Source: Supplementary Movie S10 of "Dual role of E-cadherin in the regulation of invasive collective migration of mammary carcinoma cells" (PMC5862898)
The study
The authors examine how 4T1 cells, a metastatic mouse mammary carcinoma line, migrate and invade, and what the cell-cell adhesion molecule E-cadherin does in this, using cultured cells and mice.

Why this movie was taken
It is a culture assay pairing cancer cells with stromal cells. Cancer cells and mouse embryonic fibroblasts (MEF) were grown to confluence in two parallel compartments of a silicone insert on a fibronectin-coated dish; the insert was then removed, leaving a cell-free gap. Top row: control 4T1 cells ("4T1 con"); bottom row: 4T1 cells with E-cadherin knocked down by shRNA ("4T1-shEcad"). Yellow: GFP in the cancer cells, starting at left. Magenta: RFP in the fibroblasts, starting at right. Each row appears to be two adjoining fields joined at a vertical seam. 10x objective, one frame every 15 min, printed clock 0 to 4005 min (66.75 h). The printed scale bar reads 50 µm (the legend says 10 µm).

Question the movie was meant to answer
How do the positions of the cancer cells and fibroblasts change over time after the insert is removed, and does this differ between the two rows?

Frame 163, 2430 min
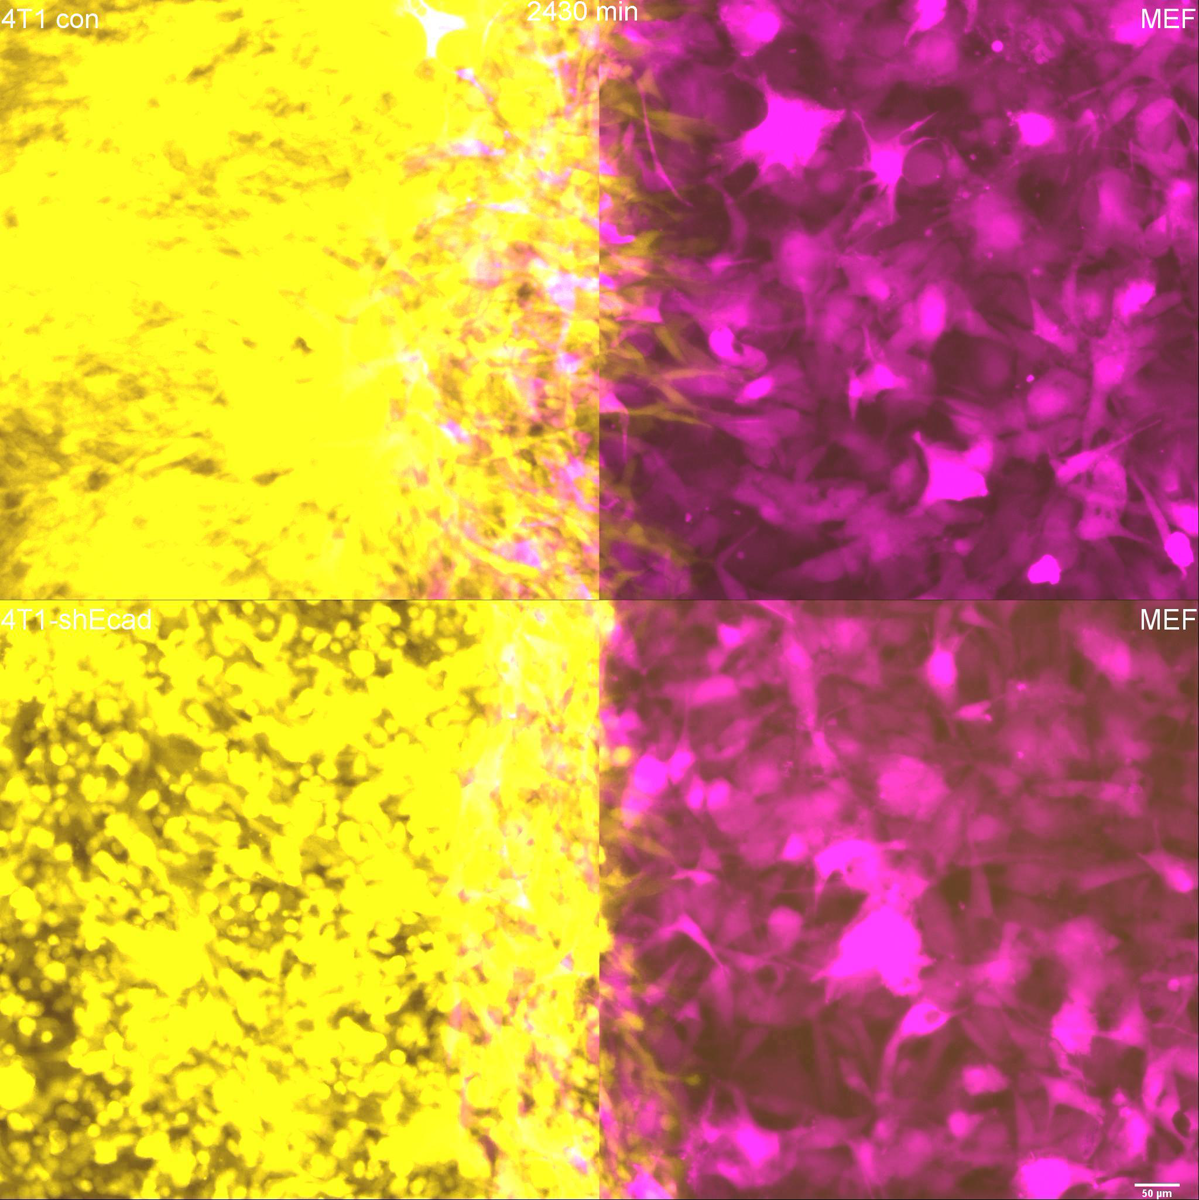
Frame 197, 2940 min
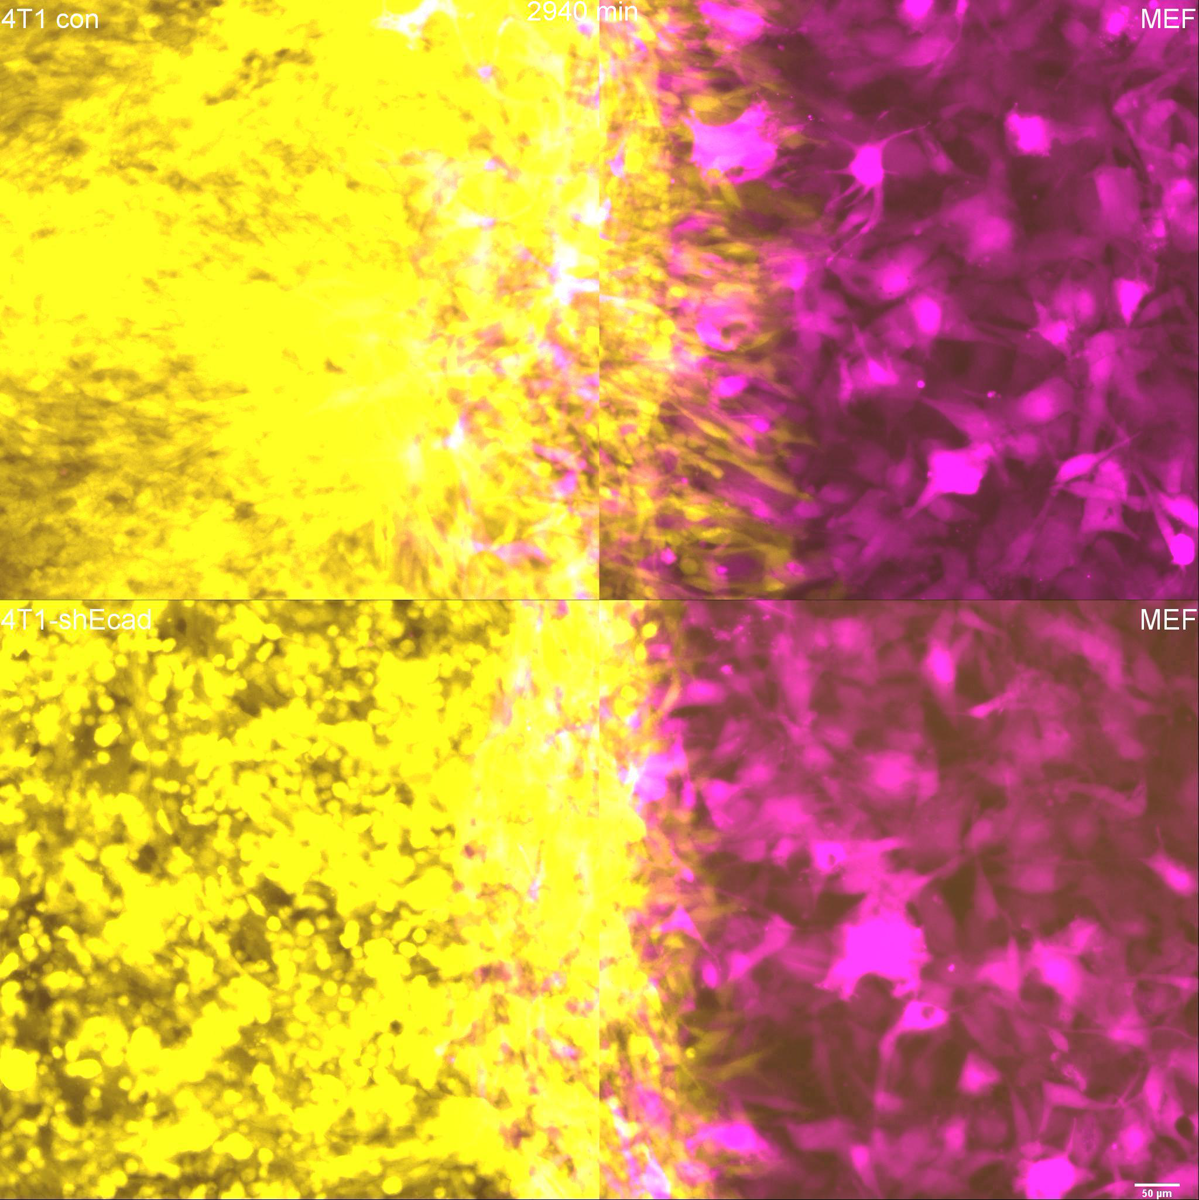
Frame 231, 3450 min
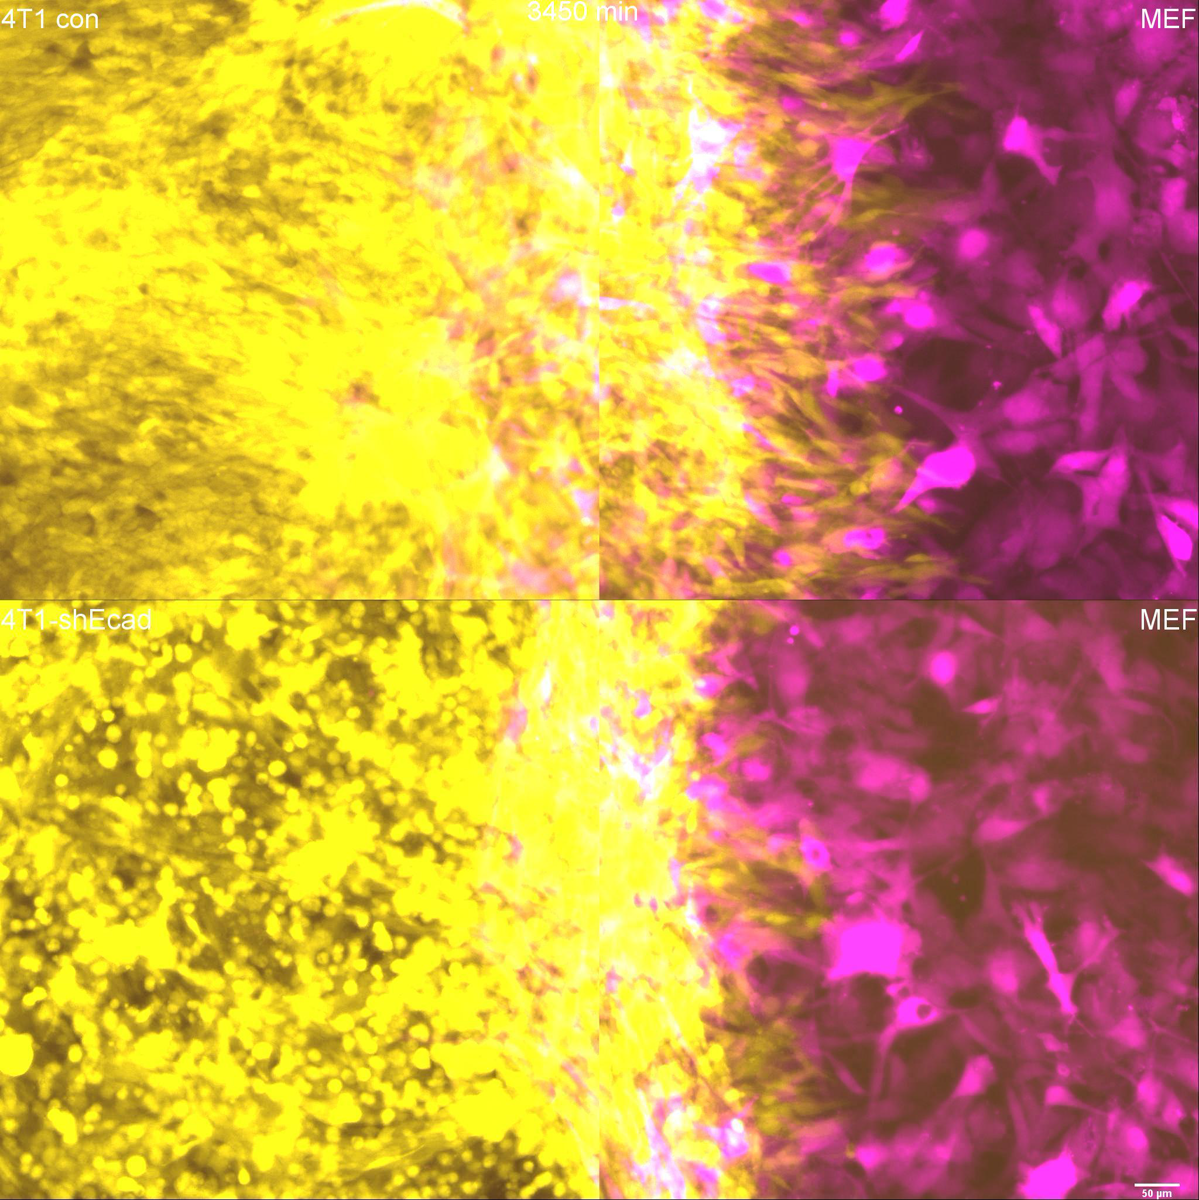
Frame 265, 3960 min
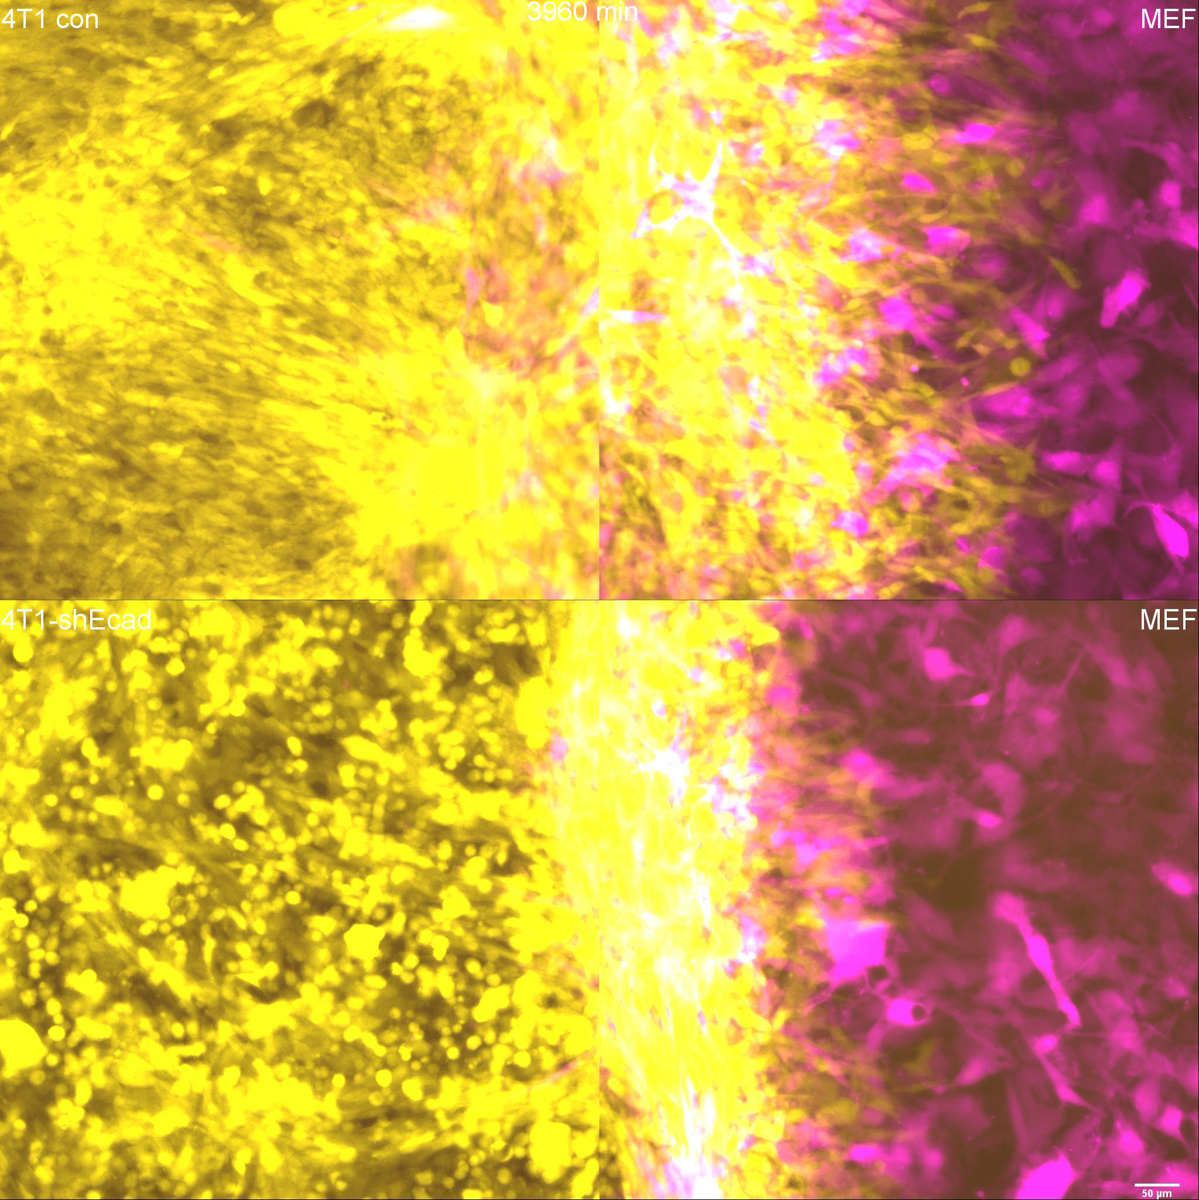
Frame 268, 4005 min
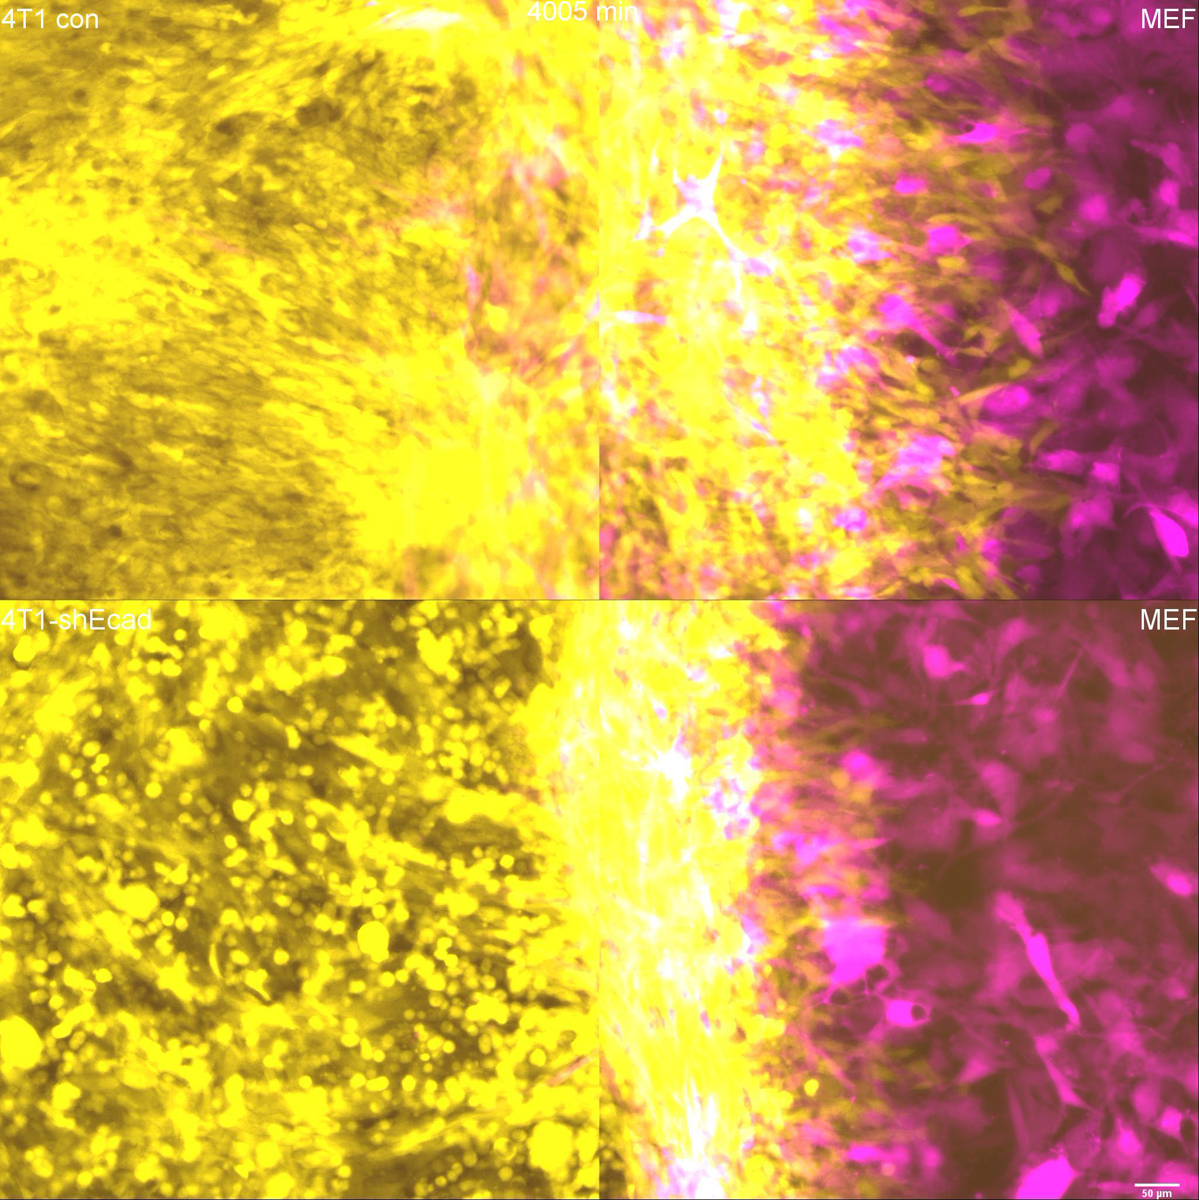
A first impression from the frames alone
Loose round knockdown cells stop sharply at the mixed band, where the layer looks continuous and bright. Seen: the cancer-only area stays a mottled layer of round cells with dark gaps, while the strip containing MEFs becomes a smooth, densely GFP-filled band with few gaps and a fairly sharp rear boundary by frames 252-268. Inference: MEFs or matrix they deposit may restore attachment and spreading of cells that adhere poorly to each other, so the two phenotypes would be set by local partner. Alternatives: round cells are hidden by saturation, or cells are simply packed against the MEFs.

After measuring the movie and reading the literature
Knockdown cancer cells fill only fibroblast strip
In one movie, cancer cells lacking E-cadherin look gap-free where they mix with fibroblasts and patchy with round cells behind them, but the mixed strip is too overexposed to show whether round cells are missing there, and no test separates a fibroblast effect from simple crowding.

Two tests the claim needs were not available: a usable count of round cells inside the bright strip, and any test of adhesion, depth or viability. Clipping of 70-73% blinds the detector: cancer-only images brightened to similar clipping drop from 3.65 to 0.10 round objects per 10,000 px, as low as the strip itself. The cause is therefore untested, and everything below comes from one knockdown field and one control field.

What is seen is a difference in texture. At the last frame, gaps are fewer among fibroblasts than just behind them in 20 of 20 height bins of the knockdown row, and in 8 of 20 of the control. The change spans about 60 px rather than being a line. It was weak at frame 184 (11 of 20) and grew later. Control cells also brighten among fibroblasts, and the field join adds a step.

The evidence on cell shape is mixed. At the late, unclipped front over fibroblasts, 4-6 round objects were found against 72-90 in the larger area far behind. The front crossing the empty gap was not depleted by density, which favours a fibroblast effect, but was less round by shape fraction, which does not. At first contact, round cells sit on or against fibroblasts, and knockdown and control fronts then score similarly. Elongated cells also lie among the round ones behind.

The strip itself moves. The fibroblast rear edge recedes from x=462 to 560 after frame 184, and patchy texture occupies the vacated ground. I first thought that cells might be reverting. Tracking argues otherwise: all 13 surviving tracers (of 40) followed back to frame 222, and all 19 (of 40) to frame 240, began outside the strip; cancer cells starting inside mostly stayed inside (7 of 9 and 8 of 10 survivors), with the fibroblasts. Many tracers were lost. Control fibroblasts also recede and move with their cancer cells, so motion is not special to knockdown.

Crowding or stacking in a moving mixed strip, with display clipping, is favoured; local rescue of spreading by fibroblasts remains possible. Fig. 7A of the source paper already shows both textures, unremarked; Fig. 7B plots only the front, and the supplement adds nothing on them. The nearest paper describes contractile fibroblast rings that stack cancer cells; what remains new is a description in one field. Unsaturated confocal stacks with a viability dye, and cell-free fibroblast matrix, would decide.

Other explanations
1. MEFs restore attachment/spreading locally (0.3). For: 4-6 round objects in the late unsaturated front versus 72-90 far behind in a larger area, lower round fraction, and by density the empty-gap front was not depleted of round objects. Against: by shape fraction the gap front was less round too; round cells on MEFs at first contact; knockdown strip no rounder than control at f90-130; only spreading-competent cells may advance. Not run here: conditioned medium, matrix, blocking.
2. Lasting MEF matrix rescues spreading (0.08). Vacated ground carries gapped texture, but that texture was carried in from behind (13 of 13 and 19 of 19 surviving tracers) and matrix may travel with the band, so this neither supports nor cleanly refutes it.
3. Saturation hides round cells in the band (0.5 that it explains most of their apparent absence; can coexist with any other). Calibration a check. It cannot create the missing dark gaps by itself, but stacked bright cells plus clipping can.
4. Seam/display scaling as main cause (0.05). Step at x~600; against: edge moves 462 to 560 within the left field.
5. Round cells are dead, shed or mitotic cells (0.4 as their identity, not exclusive). Untested: no marker.

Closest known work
PMC10618488 (opened), nearest: CAFs align parallel to the cancer boundary, form a contractile supracellular ring, slide over cancer cells and cause multilayering. Same: parallel fibroblast band; stacking here is inferred. Different: E-cadherin knockdown, MEFs receding from the cancer side, no forces. Left as new: only a descriptive gap-free/patchy contrast in one knockdown field.
PMC6707221 (opened): E-cadherin-deficient mouse mammary cells bleb and detach; laminin-332 or lowered contractility rescues, collagen I does not. Same: substrate-dependent attachment after E-cadherin loss. Different: primary cells, no fibroblast border.
PMC11391819 (opened): 4T1 E-cadherin knockdown spheroids fall into single cells and small clumps. Same line and loss of cohesion; no fibroblast rescue in passages read.
PMC3519494 (opened): normal fibroblasts raise E-cadherin in MCF-7; CAFs raise N-cadherin. PMC3296689 (opened): cadherin-23 adhesion of MCF-7 to fibroblasts. Neither, in passages read, shows rounding reversed at a border.
PMC10869726 (abstract opening only): fibroblasts enwrap cancer spheroids under confinement.

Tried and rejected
Round-cell counts inside the band (calibration failure above about 50% clipping). Reversion after MEF departure (tracers). Row-by-row correlation of the thresholded green-gap edge with the MEF edge, knockdown: unstable, -0.54 to 0.37, 0.16 at f268; so no claim that the two edges match in detail. First flow script returned nothing; replaced by block matching. S8 round counts too few to compare. Detector is not specific to detached cells: control fronts also score up to 5.2/10k px.

